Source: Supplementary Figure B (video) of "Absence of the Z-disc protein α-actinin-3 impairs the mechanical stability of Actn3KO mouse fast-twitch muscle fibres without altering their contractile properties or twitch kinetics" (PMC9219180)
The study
The authors isolate single muscle fibres from wild-type and Actn3 knockout mice (males, 12–15 months) and compare their shortening, force, elasticity, strength and structure.

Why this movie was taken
It illustrates the isolated-fibre preparation and the high-speed recording. One intact, unloaded fibre from the flexor digitorum brevis, a foot muscle, freed by collagenase, lies on glass in Krebs solution. It is field-stimulated at 20 Hz (by the methods, 1 ms, 10 V pulses for 250 ms). The genotype is not stated. No dye: left, transmitted-light image (20× objective); right, black-and-white image apparently from the automated length analysis, with horizontal lines near the fibre's two ends. Filmed at about 4,200 frames per second. The camera stamp spans about 0.49 s; the printed "sec" clock (0 to 99.80) does not match it and should not be read as real seconds. About 500 distinct images, roughly 1 ms apart. No scale bar; such fibres are about 500 µm long.

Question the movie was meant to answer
How do the fibre's length and shape behave over time when it is stimulated at 20 Hz?

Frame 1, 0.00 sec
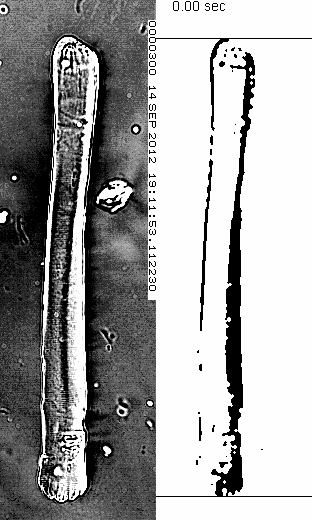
This is one intact muscle cell from the mouse foot, a multinucleate cylinder packed with myofibrils whose sarcomeres lie in series from end to end. A stimulus pulse normally fires an action potential that spreads along the sarcolemma and into the T-tubules. There, voltage sensors open ryanodine receptors, and the sarcoplasmic reticulum releases calcium. Calcium binds troponin, myosin pulls on actin and each sarcomere shortens; SERCA then pumps the calcium back. Z-discs anchor the actin filaments, cross-linked in fast fibres by α-actinin-2 and, in wild type, α-actinin-3. Pulses at 20 Hz arrive every 50 ms, so the test is whether the fibre relaxes between them or its twitches begin to fuse. Collagenase has removed the tendon load, so the readout is free shortening and passive re-lengthening, not force.

The fibre now appears relaxed and healthy: it is long, slender and gently bowed, with a mostly smooth surface and no sign of the clotted, hypercontracted shape of a dying fibre. A faint transverse texture hints at its striations, but single sarcomeres are too fine to resolve here; resting FDB sarcomeres measure about 1.95 µm in other work [PMC12581944]. Its blunt, longitudinally ridged ends are probably the former tendon junctions; the rougher lower end may carry leftover matrix or slight damage. The analysis lines bracket nearly its full extent, giving the resting length against which shortening can be judged.

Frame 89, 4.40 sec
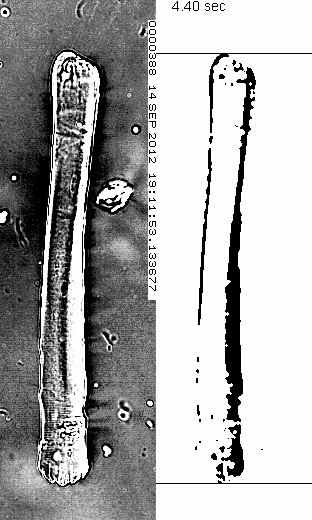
The fibre has begun its first visible contraction. It kept its resting length for about the first 15 ms by the camera stamp. Both ends then pulled inward past stationary debris, and by the current frame the cell is about 7% shorter. Because the ends converge, this is active shortening, not drift. The upper end starts about 1–2 ms before the lower, and surface marks in the upper half move with it, so the lead is in the cell itself and not in end detection. The lower end then catches up and has by now moved slightly farther; probably it was held on the glass for a moment and then let go.

The shortening took less than 7 ms, about 10 fibre lengths per second at its fastest, fitting fast myosin cycling against almost no load. Calcium release has presumably opened actin along much of the fibre: marks along the shaft converge nearly evenly, by 7–8% in each segment and less at the two ends, so each roughly 2 µm sarcomere need only shorten by about 0.15 µm. The cell stays smooth and gently bowed, without a local contraction clot. It is also about 4% wider, close to the 3–4% that constant volume predicts. The stimulus is not marked, so the quiet period cannot be read as excitation–contraction delay.

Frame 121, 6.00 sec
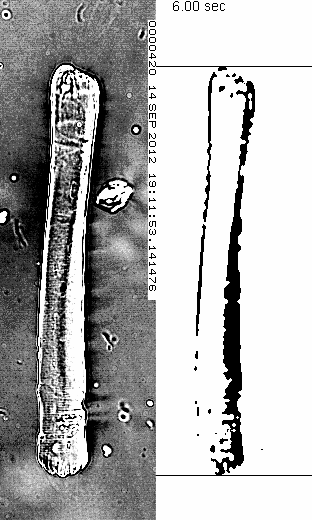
The fibre is still contracting but losing speed as it nears the top of what is probably its first twitch. Over 7.8 ms by the camera stamp it goes from about 7% to 11% below resting length. Shortening falls from roughly 7 fibre lengths per second in the first half to under 5 in the second, and neither end has begun to move back out. Calcium is presumably falling as parvalbumin and SERCA take it up, while compressed titin and other elastic structures push back; the film cannot separate these causes.

The upper end now travels about one and a half times as far as the lower, in the fibre itself as well as the analysis lines, although the lower end had moved slightly farther before this. The imbalance therefore shifts with time, as expected if the grip on the glass is uneven and changing. Surface marks move less and less toward mid-fibre, and shaft segments have each shortened by about 12–13%, so many sarcomeres share the work, about 0.25 µm each; the two ends shorten less. The fibre is about 7% wider, close to what constant volume predicts, without buckling or clotting.

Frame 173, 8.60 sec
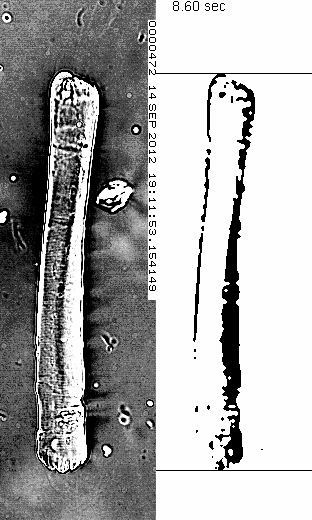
The fibre is approaching the peak of its first twitch: active pull and resistance to shortening are coming into balance. Over 12.7 ms by the camera stamp it goes from about 11% to nearly 14% below resting length. Most of that comes in the first half; shortening slows from roughly 4 fibre lengths per second to about 0.6, and neither end moves back out. Some 27 ms after it began, shortening has almost stopped. In a study of similar fibres, single twitches peaked at about 12% shortening in both genotypes, and calcium fell with time constants near 2 ms and then 16–25 ms [PMC4295894]. Free calcium has therefore probably dropped well before this, so the lag would reflect calcium leaving troponin and cross-bridges detaching. With no tendon to pull it back, the cell must re-extend using strain stored in titin, the cytoskeleton and the surface.

The upper end still travels about 1.7 times as far as the lower, while marks at mid-fibre stay nearly still. Shaft segments have each shortened by about 15%, roughly 0.3 µm per sarcomere, and the lower end only about 8%. The shaft is about 9% wider and unclotted, consistent with distributed, reversible contraction, though reversal is still to be seen.

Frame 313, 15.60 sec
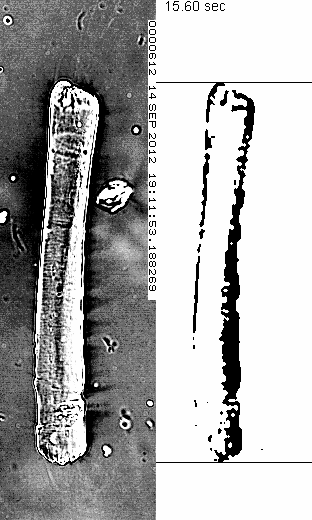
The fibre is now making its second contraction from an almost unrelaxed length, so the shortening adds up between pulses. Its first twitch peaked at about 14%, some 37 ms after it began. Both ends then crept outward, but by only about 0.2% of the length before the next contraction caught them, so relaxation had barely started. Both ends then moved inward almost equally, bringing the cell to about 17–18%, roughly 0.35 µm per sarcomere. The new onset comes 50 ms after the first, which matches 20 Hz and suggests each pulse triggers a fresh calcium release.

Holding its length does not show that the fibre kept generating force: free calcium and cross-bridges may have largely fallen away, while weak titin recoil against internal viscosity and glass adhesion re-extends the cell too slowly. Residual active pull could also contribute. This second step is smaller and slower than the first, at about 3 fibre lengths per second, probably because of stiffer compressed structures, less favourable filament overlap or reduced calcium release. The shaft stays unclotted, but reversibility is still unproven.

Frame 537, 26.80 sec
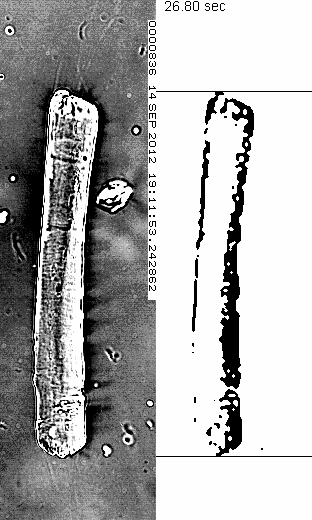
The fibre completes its second contraction, begins to give way, and is then caught by a third, so successive twitches keep summing into a ratchet-like shortening. By the camera stamp, it goes from about 17–18% to a peak near 18.5% below resting length, then re-lengthens by only about 0.3% over some 15 ms. Both ends then move inward again, bringing it to about 20–21%. This onset falls roughly 50 ms after the second, again matching 20 Hz.

The steps are shrinking: about 14%, 4.7%, and now 2.4% so far. Each pulse probably still releases calcium, but against a growing limit. Shaft segments have shortened rather evenly, by 20–24%, and the lower end less. If resting sarcomeres are near 2 µm, they are now about 1.6 µm. At that length, actin filaments overlap each other and the myosin filaments, themselves about 1.6 µm long, approach the Z-discs. Declining calcium release could also contribute. The shaft is about 14% wider, as constant volume roughly predicts, and unclotted, which argues against local hypercontraction, but the fibre's ability to re-extend remains untested.

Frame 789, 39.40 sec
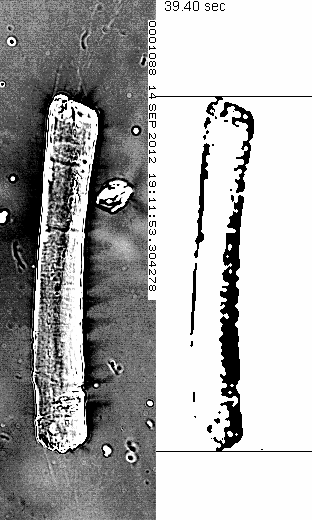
The fibre finishes its third contraction, barely starts to relax and makes a fourth, so it still recovers almost nothing between pulses. By the camera stamp, it peaks near 21% below resting length about 28 ms after the third onset, then re-lengthens by about 0.3%. Both ends then move inward about equally, reaching roughly 22–23% within 20 ms and almost stopping after that. The onset again fits 20 Hz.

The steps now run about 14%, 4.7%, 2.8% and 2.0%: each is smaller than the last, but the decline is easing, so the fibre has not met an abrupt stop. It shortens more slowly, though, at no more than about 1.5 fibre lengths per second. Surface marks show shaft segments shortened by 22–26%, with only the lower end lagging at about 15%, so the sharing is fairly even. Sarcomeres of 2 µm at rest would now be near 1.55 µm, slightly shorter than their myosin filaments, which would then press on or into the Z-disc lattice; resting sarcomere length is not measured here. The shaft is about 16% wider, without a local clot, so the cell is compacting along its length, but substantial recovery is still unseen.

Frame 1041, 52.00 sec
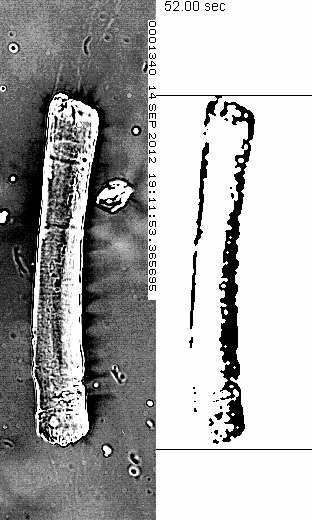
The fibre passes the peak of its fourth contraction near 22.6%, gives back about 0.3%, and is caught by a small fifth contraction that takes it to almost 24% below resting length. The fifth begins 50 ms after the fourth by the camera stamp, exactly as 20 Hz predicts, and peaks about 26 ms later; by the current frame the cell has only just begun to ease from it. A 250 ms train would contain five pulses, so this may be the last.

Both ends start inward, but the lower goes several times as far, and surface marks then shift toward the upper end while that end creeps back out. The cell therefore slides as it shortens, probably because its grip on the glass is uneven. The lower analysis line stays behind, detached from the fibre's outline, so the bracketed length misses this step.

The fifth step, about 1.5%, continues the decline, consistent with sarcomeres near their shortening limit or with smaller calcium release. Shaft segments have shortened by 23–27%, and the cell is about 16% wider, close to the 14–15% expected at constant volume. The shaft remains unclotted, and only traces of re-lengthening have been seen.

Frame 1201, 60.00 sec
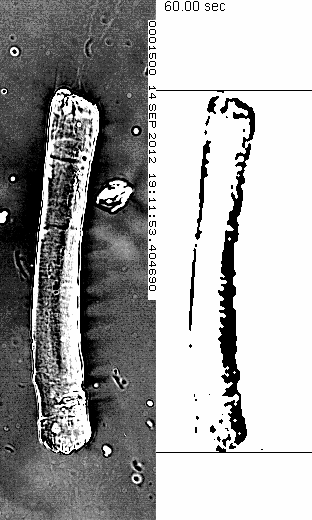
The fibre has begun to relax, its first sustained re-lengthening. Over 39 ms by the camera stamp, both ends move outward past stationary debris, the lower about twice as far, while surface marks about a third of the way from the upper end barely move. The cell is therefore re-extending rather than sliding, going from about 24% to 21% below resting length. It averages under 1 fibre length per second, more than tenfold slower than the first contraction, but speeds up throughout.

A sixth pulse at 20 Hz should have fallen within this interval, but no contraction interrupts the lengthening, so the five-pulse train has probably ended. With calcium presumably pumped away and few cross-bridges left, recoil of compressed titin, cytoskeleton and perhaps myosin filaments pressed against Z-discs probably pushes the sarcomeres apart, opposed by internal viscosity and glass adhesion. Slow cross-bridge detachment could also set the pace. The cell's bow deepens slightly as its ends swing to one side, as it might if the shaft is now pushing against that resistance. The shaft stays unclotted, and the shortening is at least partly reversible; most of it remains.

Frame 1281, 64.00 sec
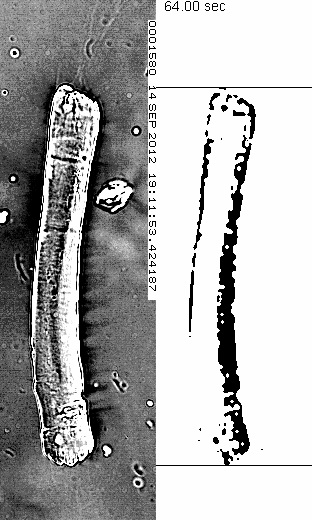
The fibre's relaxation is speeding up. In 19.5 ms by the camera stamp it goes from about 21% to 18% below resting length, at nearly 2 fibre lengths per second, more than twice the rate of the interval before, and the second half is faster than the first.

A simple spring pushing against constant drag would be fastest at the start and then slow, so the acceleration weakens passive recoil alone as the explanation for the slow beginning. Probably a brake is letting go: residual cross-bridges detaching as SERCA clears the last calcium and thin filaments switch off cooperatively, or adhesion to the glass yielding. Length alone cannot separate them.

The lower end travels three to four times as far as the upper. Surface marks in the upper third hardly move, and displacement grows with distance below them, so the cell is probably anchored there while sarcomeres along most of its length re-extend. The bow deepens further, to roughly a third of the fibre's width, although the surface stays smooth. Nothing holds the ends, so the bending probably means that the lengthening shaft is pushing against drag or adhesion; earlier re-extension along the convex side could also bend it.

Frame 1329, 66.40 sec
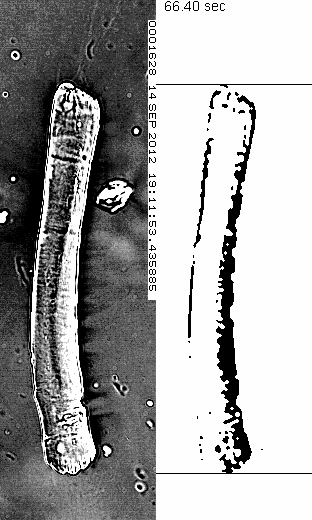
The fibre keeps re-extending, at a rate that has roughly levelled off rather than accelerating markedly. In 11.7 ms by the camera stamp it goes from about 18% to 15–16% below resting length, at just over 2 fibre lengths per second, with no renewed contraction. It has now recovered about a third of its peak shortening.

If resting sarcomeres are near 2 µm and share the change evenly, they now average about 1.7 µm, so myosin filaments should no longer press on Z-discs. Titin and the cytoskeleton probably still push, ever more weakly. A steady speed under a weakening push suggests resistance is still falling, through cross-bridge detachment or loosening adhesion.

Marks in the upper third stay nearly still, while the ends move outward from them and displacement increases toward the lower end. The lower end travels farther largely because more sarcomeres lie between it and the anchored region, so re-extension looks distributed along the cell.

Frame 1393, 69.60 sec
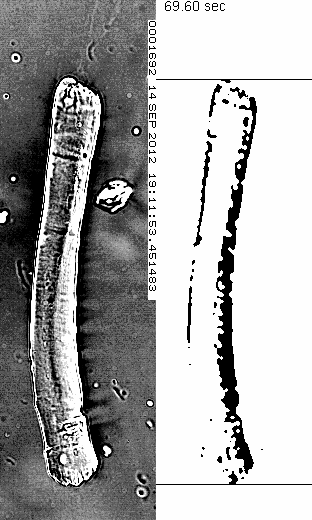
The fibre has now undone about half of its peak shortening and is still re-extending steadily, with no renewed contraction. In 15.6 ms by the camera stamp it goes from about 15–16% to 12% below resting length, still at just over 2 fibre lengths per second. The lower end again travels about twice as far as the upper. Marks about a third of the way down stay nearly still and displacement grows away from them, so many sarcomeres are lengthening together, now averaging perhaps 1.75 µm.

The fibre has just passed back through 14% shortening, a length it left by only about 0.2% after the first twitch before the second began. At that length, elastic recoil evidently can re-extend it quickly. This weakens my earlier suggestion that the hold reflected recoil too weak for viscosity and adhesion. Residual cross-bridge pull, from calcium or myosin still bound to the thin filaments, probably held it then and has now largely gone; a looser grip on the glass remains possible.

The bow keeps deepening as the cell lengthens, to nearly half its resting width, consistent with a shaft that pushes its ends outward against resistance.

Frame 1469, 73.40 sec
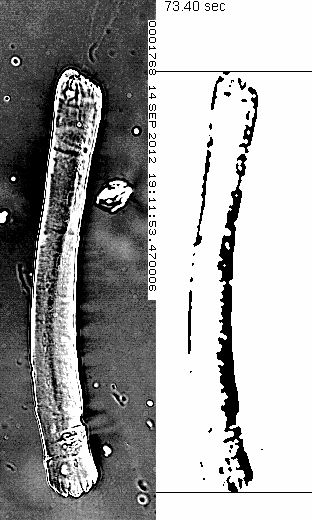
The fibre relaxes at its fastest rate in the movie so far, then starts to slow only near the end of the interval. In 18.5 ms by the camera stamp it re-extends from about 12% to 8% below resting length, at 2.2–2.3 fibre lengths per second, with no renewed contraction. About two thirds of its peak shortening is now undone, and sarcomeres would average about 1.85 µm if they share the change evenly.

Since the cell was 18% short, the remaining shortening has more than halved, yet its speed is no lower. A simple spring against constant drag would have slowed by more than half. Resistance has therefore probably kept falling as the last cross-bridges detach or the cell's hold on the glass loosens; a recoil that is not proportional to shortening could also explain it.

The nearly still marks now lie about 40% of the way down, and the ends move more equally, the lower about a third farther. The anchored region is therefore probably giving way. The bow reaches its deepest, with mid-shaft offset by about half the resting width, just as re-extension is fastest. This fits a soft shaft that bends under its own outward push against drag. The surface stays smooth, without a kink.

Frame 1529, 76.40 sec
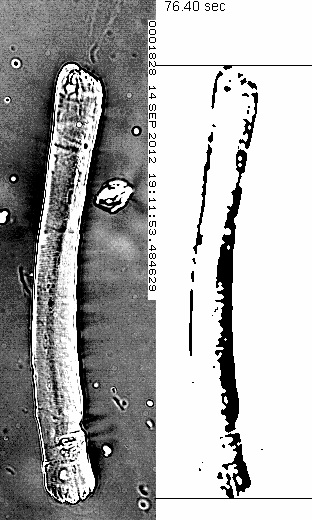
The fibre is now about three-quarters recovered and its re-extension is slowing, without another contraction. In 14.6 ms by the camera stamp its own outline goes from about 8% to 5–6% below resting length; the rate falls from about 2 to 1.5 fibre lengths per second. The lower analysis line jumps outward in the first 3 ms and then stays put while the tip moves on, so the bracket misrepresents the time course.

Both ends move about equally, and the nearly still marks now lie at mid-fibre, where even re-extension along the whole cell would put them. The upper third, which hardly moved early in relaxation, is now travelling outward, so its hold on the glass has probably eased. The lower tip has passed slightly beyond its resting position while the upper end is still well inside its own, so the whole cell has shifted toward its lower end during recovery.

The bow has started to straighten as the cell slows, as expected if drag on the moving ends had bent it. With sarcomeres averaging perhaps 1.9 µm, little elastic recoil should remain.

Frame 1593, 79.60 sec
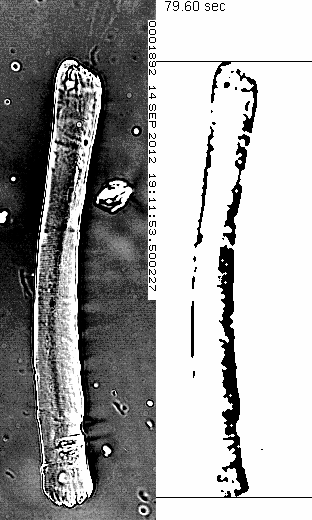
The fibre is coming to the end of its relaxation, and re-extension is now clearly slowing. Over 15.6 ms by the camera stamp its own outline lengthens by nearly 2%, leaving it very roughly 4% below rest, at about 1 fibre length per second. The bracket shows less than half of that gain because the lower line stays back while the fibre's tip moves out past it.

Speed now falls as the remaining shortening shrinks, as expected when a dwindling elastic push acts against nearly constant drag. The brake inferred earlier, whether cross-bridges or adhesion, has therefore probably finished releasing.

Both ends advance about equally. Marks near mid-fibre stay still and displacement grows from them toward each end, about as it would if sarcomeres all along the cell were lengthening together. The lower end also swings back sideways and the bow eases further, suggesting that it is not firmly stuck to the glass and that the bending load fades as the push and the speed fall.

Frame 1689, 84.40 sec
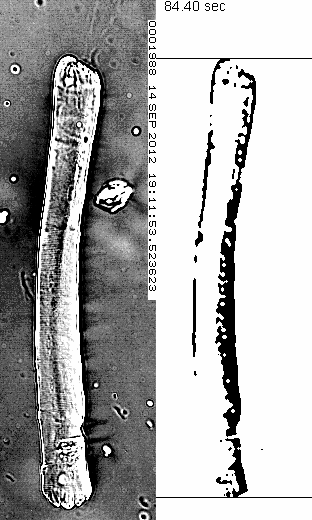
The fibre is in the slow tail of its relaxation, with almost no push left to lengthen it. Over 23.4 ms by the camera stamp its own outline gains only about 1%, leaving it very roughly 3% below rest. At about 0.4 fibre lengths per second, that is less than half the previous speed. The upper end makes most of its advance in the first half, then nearly stops; the lower tip hardly moves, so the equal motion of the ends has ended.

This continued slowing supports a dwindling elastic recoil against steady drag: as sarcomeres approach slack length, titin and the cytoskeleton push progressively less. The small remaining deficit could be this slow tail, light adhesion to the glass, or a little residual cross-bridge tension; length alone cannot tell.

The bow eases slightly further as mid-fibre and ends shift sideways in opposite directions, so a tiny part of the end-to-end gain is straightening. The shaft stays smooth and unclotted, and no new contraction appears.

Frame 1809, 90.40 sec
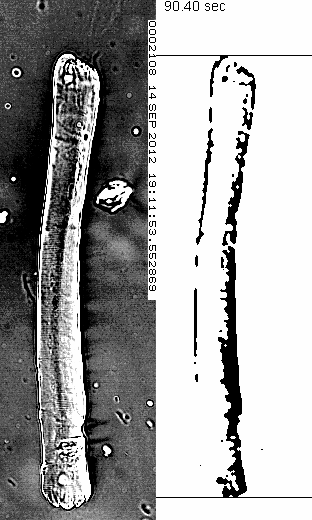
The fibre has almost stopped re-extending and is settling near its resting length. Over 29 ms by the camera stamp its outline gains only about 0.5%, leaving it very roughly 2–3% below rest, at under 0.2 fibre lengths per second. Nearly all the gain is at the upper end, with marks close to that tip moving along with it, while the lower end is essentially still.

Speed has about halved again although the remaining deficit has shrunk much less. If both estimates hold, the elastic push is running out slightly short of the original length. Light adhesion to the glass, a trace of cross-bridge tension or a weak push near slack length could hold it there; the deficit is also close to the measurement error.

Mid-fibre shifts sideways opposite to the upper end, so the bow keeps easing, but that adds only a tiny part of the gain. The shaft stays smooth and unclotted, and no contraction interrupts this recovery.

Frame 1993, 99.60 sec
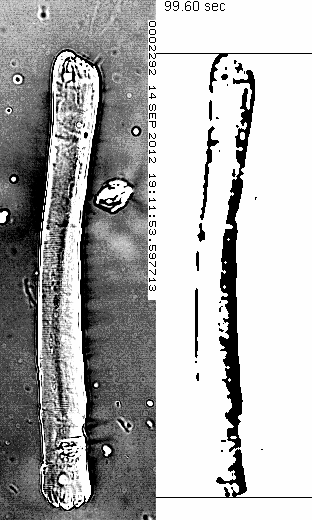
The fibre has all but finished relaxing and only creeps toward rest. Over 45 ms by the camera stamp its upper end advances another 0.5% or so while the lower end stays still, leaving the cell very roughly 1.5–2% below resting length. At about 0.1 fibre lengths per second, it is slower again. Mark displacement declines gradually from the upper tip toward the lower end, so the small gain seems spread along the cell. This continuing creep weakens my suggestion that the elastic push was running out short of rest: part of the deficit is still slow recoil.

Nearly a full 20 Hz period passes without a contraction, as expected after a five-pulse train. Overall, the fibre shortened in five summed, shrinking steps to almost 24%, then recovered about 93% of that over roughly 245 ms, first slowly, then fast, then slowly. It has not returned exactly to where it began: the whole cell lies slightly nearer its lower end, and its bow, though much eased, is still about twice as deep as at rest, so it probably no longer sits on the glass as before. Its smooth, unclotted shaft supports reversible contraction without visible damage; these data cannot reveal its genotype.

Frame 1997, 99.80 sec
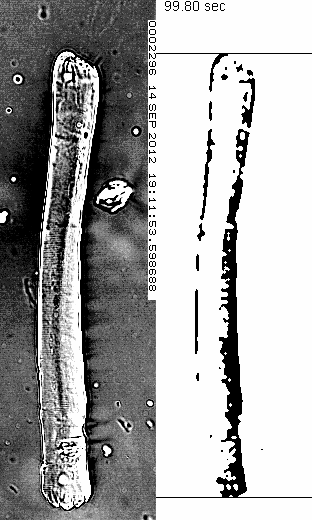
The fibre does not visibly change: the camera stamp advances by only about 1 ms, and both ends, the surface marks and the gentle bow stay in place. At the last creep rate, about 0.1 fibre lengths per second, the cell would gain only about 0.01% of its length, so this stillness cannot show that recoil has stopped. The dimmer image and altered black-and-white pattern reflect brightness, not a change in the cell.

The recording therefore ends with the fibre very roughly 2% below rest. Whether slow titin recoil would close that gap, or light adhesion to the glass or residual cross-bridge tension would hold it, stays open. The lower analysis line still lies inside the fibre's tip, so the bracketed length probably understates the recovery. The smooth, unclotted shaft fits a cell that survived the train, though only another stimulus could show that it still contracts normally.

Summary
Each pulse normally triggers sarcoplasmic reticulum calcium release, myosin pulls on actin, and sarcomeres in series shorten the cell; calcium reuptake then lets titin and other elastic structures push it back. All times follow the camera stamp. The fibre stayed at rest for about 15 ms, then shortened about 14% in roughly 37 ms, fastest at about 10 fibre lengths per second. Four more contractions followed at 50 ms intervals, taking it to about 18.5%, 21% and 22.5%, then almost 24% near 242 ms. Between them it gave back only 0.2–0.3%. Sustained re-lengthening began at about 245 ms: under 1 fibre length per second until about 280 ms, about 2 between roughly 313 and 360 ms with a maximum near 343 ms, then ever slower. At the end, near 487 ms, the outline was 1.5–2% below rest. Shortening was shared fairly evenly along the shaft, which never clotted. Residual cross-bridges probably braked early recoil, but calcium, force and sarcomere length were not measured.

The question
At 20 Hz the fibre shortens in five summed, shrinking steps, barely starting to relax between them, then recovers about 93% of its peak shortening. The movie answers clearly for overall length: compare clocks 0.00 (rest), 26.80 (20–21% shorter), 64.00 (about 18%, re-extending), 79.60 (about 4%) and 99.80 (about 1.5–2%). Clocks 4.40, 15.60, 39.40 and 52.00 document other steps. Shape is answered too: the cell widens by about 16% at peak shortening, close to the 14–15% expected at constant volume, and narrows again as it lengthens. Its gentle bow hardly changes during shortening, deepens during relaxation to about half the resting width near 73.40, then eases, but at the end is still about twice as deep as at rest. The stimulus is unmarked, and the lower analysis line lags the tip at 52.00 and late in recovery. One fibre of unstated genotype cannot show an α-actinin-3 effect.

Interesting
1. The fibre barely left 14% shortening after its first twitch, yet passed quickly through that length during final relaxation. Fast re-extension began perhaps 70–90 ms after the fifth onset, longer than the pulse interval. In similar fibres, twitch calcium falls with time constants near 2 ms and then 16–25 ms, faster without α-actinin-3 [PMC4295894], so slow release of calcium from thin filaments and of cross-bridges probably explains the summation. Moderately sure; loosened adhesion is an alternative. Test with single pulses, fast calcium dyes, a myosin inhibitor applied at peak, and a non-adhesive surface.

2. The steps shrank smoothly: about 14%, 4.7%, 2.8%, 2.0% and 1.5%. Sarcomere crowding or declining calcium release could cause this. The pattern is clear, the cause uncertain. Test by imaging striations and calcium together, and by starting from stretched fibres.

3. The cell bends most when it re-extends fastest and straightens as it slows. Its recoil probably pushes a soft shaft against drag or adhesion; uneven relaxation across its width is an alternative. The bending is clear, the cause moderately likely. Test by changing bath viscosity and surface adhesion.

4. Dark transverse bands in the upper half sharpen as the cell shortens and soften later. They might be sarcolemmal folds or unevenly shortened sarcomeres. Low confidence, since focus and contrast also change. Test with membrane dye and high-speed sarcomere imaging.

